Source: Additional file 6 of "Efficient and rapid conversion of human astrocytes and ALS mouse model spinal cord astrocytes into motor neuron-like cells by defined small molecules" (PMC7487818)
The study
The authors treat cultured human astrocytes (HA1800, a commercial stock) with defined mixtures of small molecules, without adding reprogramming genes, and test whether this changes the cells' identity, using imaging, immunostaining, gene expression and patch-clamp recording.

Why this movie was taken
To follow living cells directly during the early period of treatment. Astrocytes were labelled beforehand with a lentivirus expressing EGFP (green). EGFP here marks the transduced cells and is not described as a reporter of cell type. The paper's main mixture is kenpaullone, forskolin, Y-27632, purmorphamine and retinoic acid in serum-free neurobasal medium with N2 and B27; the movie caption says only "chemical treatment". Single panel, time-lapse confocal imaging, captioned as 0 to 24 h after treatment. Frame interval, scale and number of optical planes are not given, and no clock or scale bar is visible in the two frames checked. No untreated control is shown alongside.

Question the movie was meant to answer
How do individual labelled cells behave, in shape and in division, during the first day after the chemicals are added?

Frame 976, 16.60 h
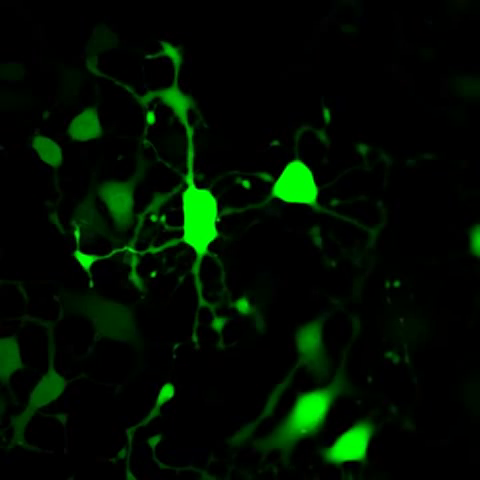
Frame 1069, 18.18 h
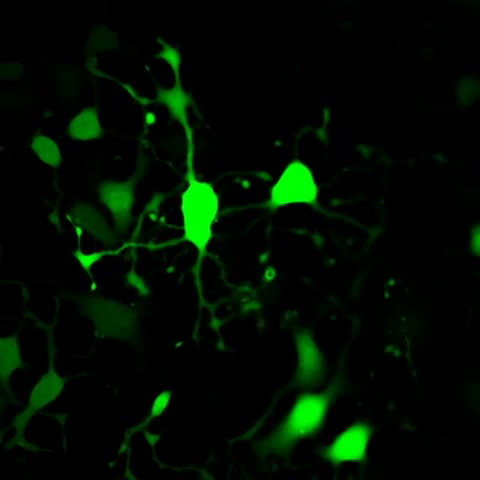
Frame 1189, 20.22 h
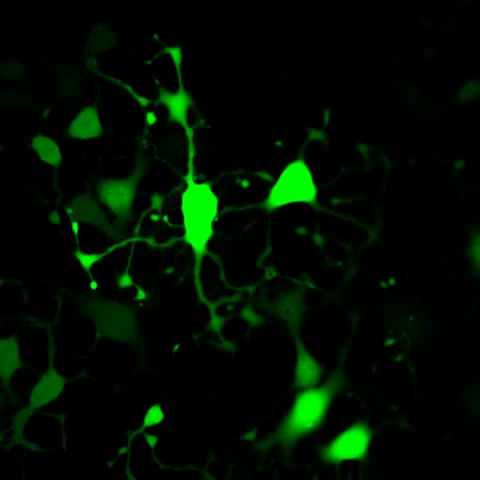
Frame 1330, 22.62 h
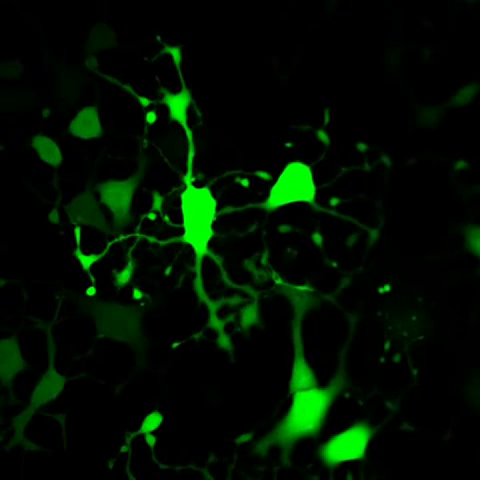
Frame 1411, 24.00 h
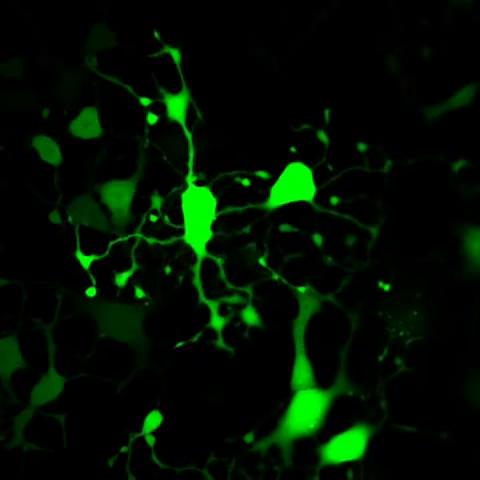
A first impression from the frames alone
Protrusions from three cells converge on one small site within about 3 h and end as a line of thin, aligned strands. Seen: the neighbour's new process and the left cell's basal fan arrive at about 16.6-17 h. The migrating cell's sheet arrives from the opposite side by about 19-20 h. A bright strand then runs along that sheet's upper edge, and by 24 h the neighbour's thread lines up with its pointed end. A curved process that seems to come from the brighter cell below also reaches the sheet's outer corner, closing a rounded empty loop. Inference: the first contact may create a local cue or adhesion that recruits later protrusions, giving a tension-bearing multicellular node. Chance overlap in a crowded arbor remains possible.

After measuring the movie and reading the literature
A thin thread bends when a cell arrives
In one event in one movie of chemically treated human astrocytes, a thin thread that was already stretched between two processes bent towards a third cell within about 25 minutes, as the gap between them closed, and stayed bent.

The first reader saw protrusions from three cells meet at a small site and end as aligned strands, and suggested that a first contact recruits later ones into a tension-bearing node. This rests on one site in one movie. The tests that would settle the cause (cutting, z-stacks, separate colours) cannot be run, and the convergence test that could be run found an ordinary number of processes there at 24 h.

The meeting is real, but its order needs correcting. By 15.4 h a curved process from the lower bright cell and the upper process of the migrating cell already formed an X-shaped junction to the right. From it a fine diagonal process grew up and left, while the neighbour's new process dropped into the gap at 16.8-17.0 h beside the left cell's fan. A faint strand joined the diagonal to the neighbour's ring-shaped tip between about 17.7 and 18.8 h. The migrating cell's sheet was then still 20 px or more below. So the strand is not made by the sheet's edge, and the 'late' curved process came first.

The best part follows. The strand's middle held at y=278-280 from 18.6 to 20.3 h, then moved 10 px towards the migrating cell in about 25 minutes and stayed within 4 px of there. Its bow reversed while both ends stayed put. Of 730 samples on processes elsewhere, none shifted 9 px or more in the same interval and two shifted 7 or more; the same follower gave 7.5-11 px on the strand. The dark gap between strand and sheet closed at the same time. The order is not perfectly clean: the strand had begun to straighten, and moved 1-2 px, before the gap had fully closed.

I think local contact with mechanical coupling is the likeliest reading of this one event (about 65%). The movement and its timing are seen; adhesion and pulling are inferred. Recruitment by a first contact is not supported, since several protrusions were under way before any contact. A node under tension across several cells is unproven, and no soma clearly responded.

The source paper describes rapid shape change and neurite outgrowth without division; the passages and Figures 1-6 say nothing about contacts or pulling. Additional file 4b could not be opened. The nearest opened work shows axon protrusions that attach to and pull on neighbouring axons (PMC5478281); convergence sites (PMC2582457) and neurite tension (PMC3222678) are also known. What is left as new is the setting and the sequence, which earns a modest score.

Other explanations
1. Chance overlap. For the convergence: about 70%, since arm numbers are ordinary at 24 h. For the bend: about 10%, since 0 of 730 samples elsewhere shift as far.
2. Contact-recruited convergence (local cue). For: successive arrivals over about 4 h. Against: the X preceded the neighbour's process; the diagonal and the neighbour's process grew at the same time; the sheet first spread towards the left fan too. About 8%.
3. Focus or height change, or a new sheet edge replacing the old strand. For: one plane; blurred cells sharpen during the movie; the strand dims at 1198-1204 before brightening. Against: intermediate positions at 3-frame steps and no shift in neighbouring threads. About 20%.
4. The strand moves by its own shortening or by the diagonal process bending, then sticks. For: straightening and a 1-2 px shift before the gap closes. Against: shortening between fixed ends cannot carry it 7.7 px past the chord. It may explain the first part; about 15% as the whole.
5. Retraction fibre left by the narrowing sheet. Against as the origin: the strand predates the sheet. It may explain late brightening, about 30%.

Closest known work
Nearest: PMC5478281 (opened, passages). Axon shafts adhere and zipper against tension, and thin lateral protrusions can attach to nearby axons and pull on them. Same: attachment and pulling that reshape a thread. Differs: olfactory axons, measured forces; here a broad front of a migrating, chemically treated astrocyte and no force.
PMC2582457 (opened, passages): dendrites of many neurons converge at shared sites more often than in simulations, and the authors suggest that a contact secretes attractants for further branches. Same: the first reader's recruitment idea. Differs: mature neurons and statistics over fields; this movie does not support recruitment.
PMC3222678 (opened, passages): straight fasciculated neurites read as tension that couples migrating neurons. Differs: soma clustering on patterns.
Not opened: PMC3862581 (dendritic intersections as targets for axons); PMC13237313 (tunnelling nanotube formation).
Left as new: only the setting and the sequence, namely one preformed strand bent as a front arrived, 20 h into treatment.

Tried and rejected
Ridge tracing before frame 988 took false detours because no strand existed; discarded. Arm counting is a weak convergence statistic: it depends on skeleton quality and cannot assign arms to cells. The sheet-top readout hit its y=282 limit after about 20 h, so it was replaced by the gap measurement. Soma tracks gave no clear response: the left soma moved about 5 px up and 4 px back, starting before the events, and the migrating and lower cells merge in the mask. Ownership of the diagonal process (lower bright or migrating cell) stayed unresolved. The blind base-rate sampler did not hit the strand (0 of 25 in the site box), so its only positive control is the strand followed on purpose. The late creep of the ring was not lasting as measured: the detected spot is at (280,283) at 22.9 h but at (274,277) at 23.9 h as the ring disappears.

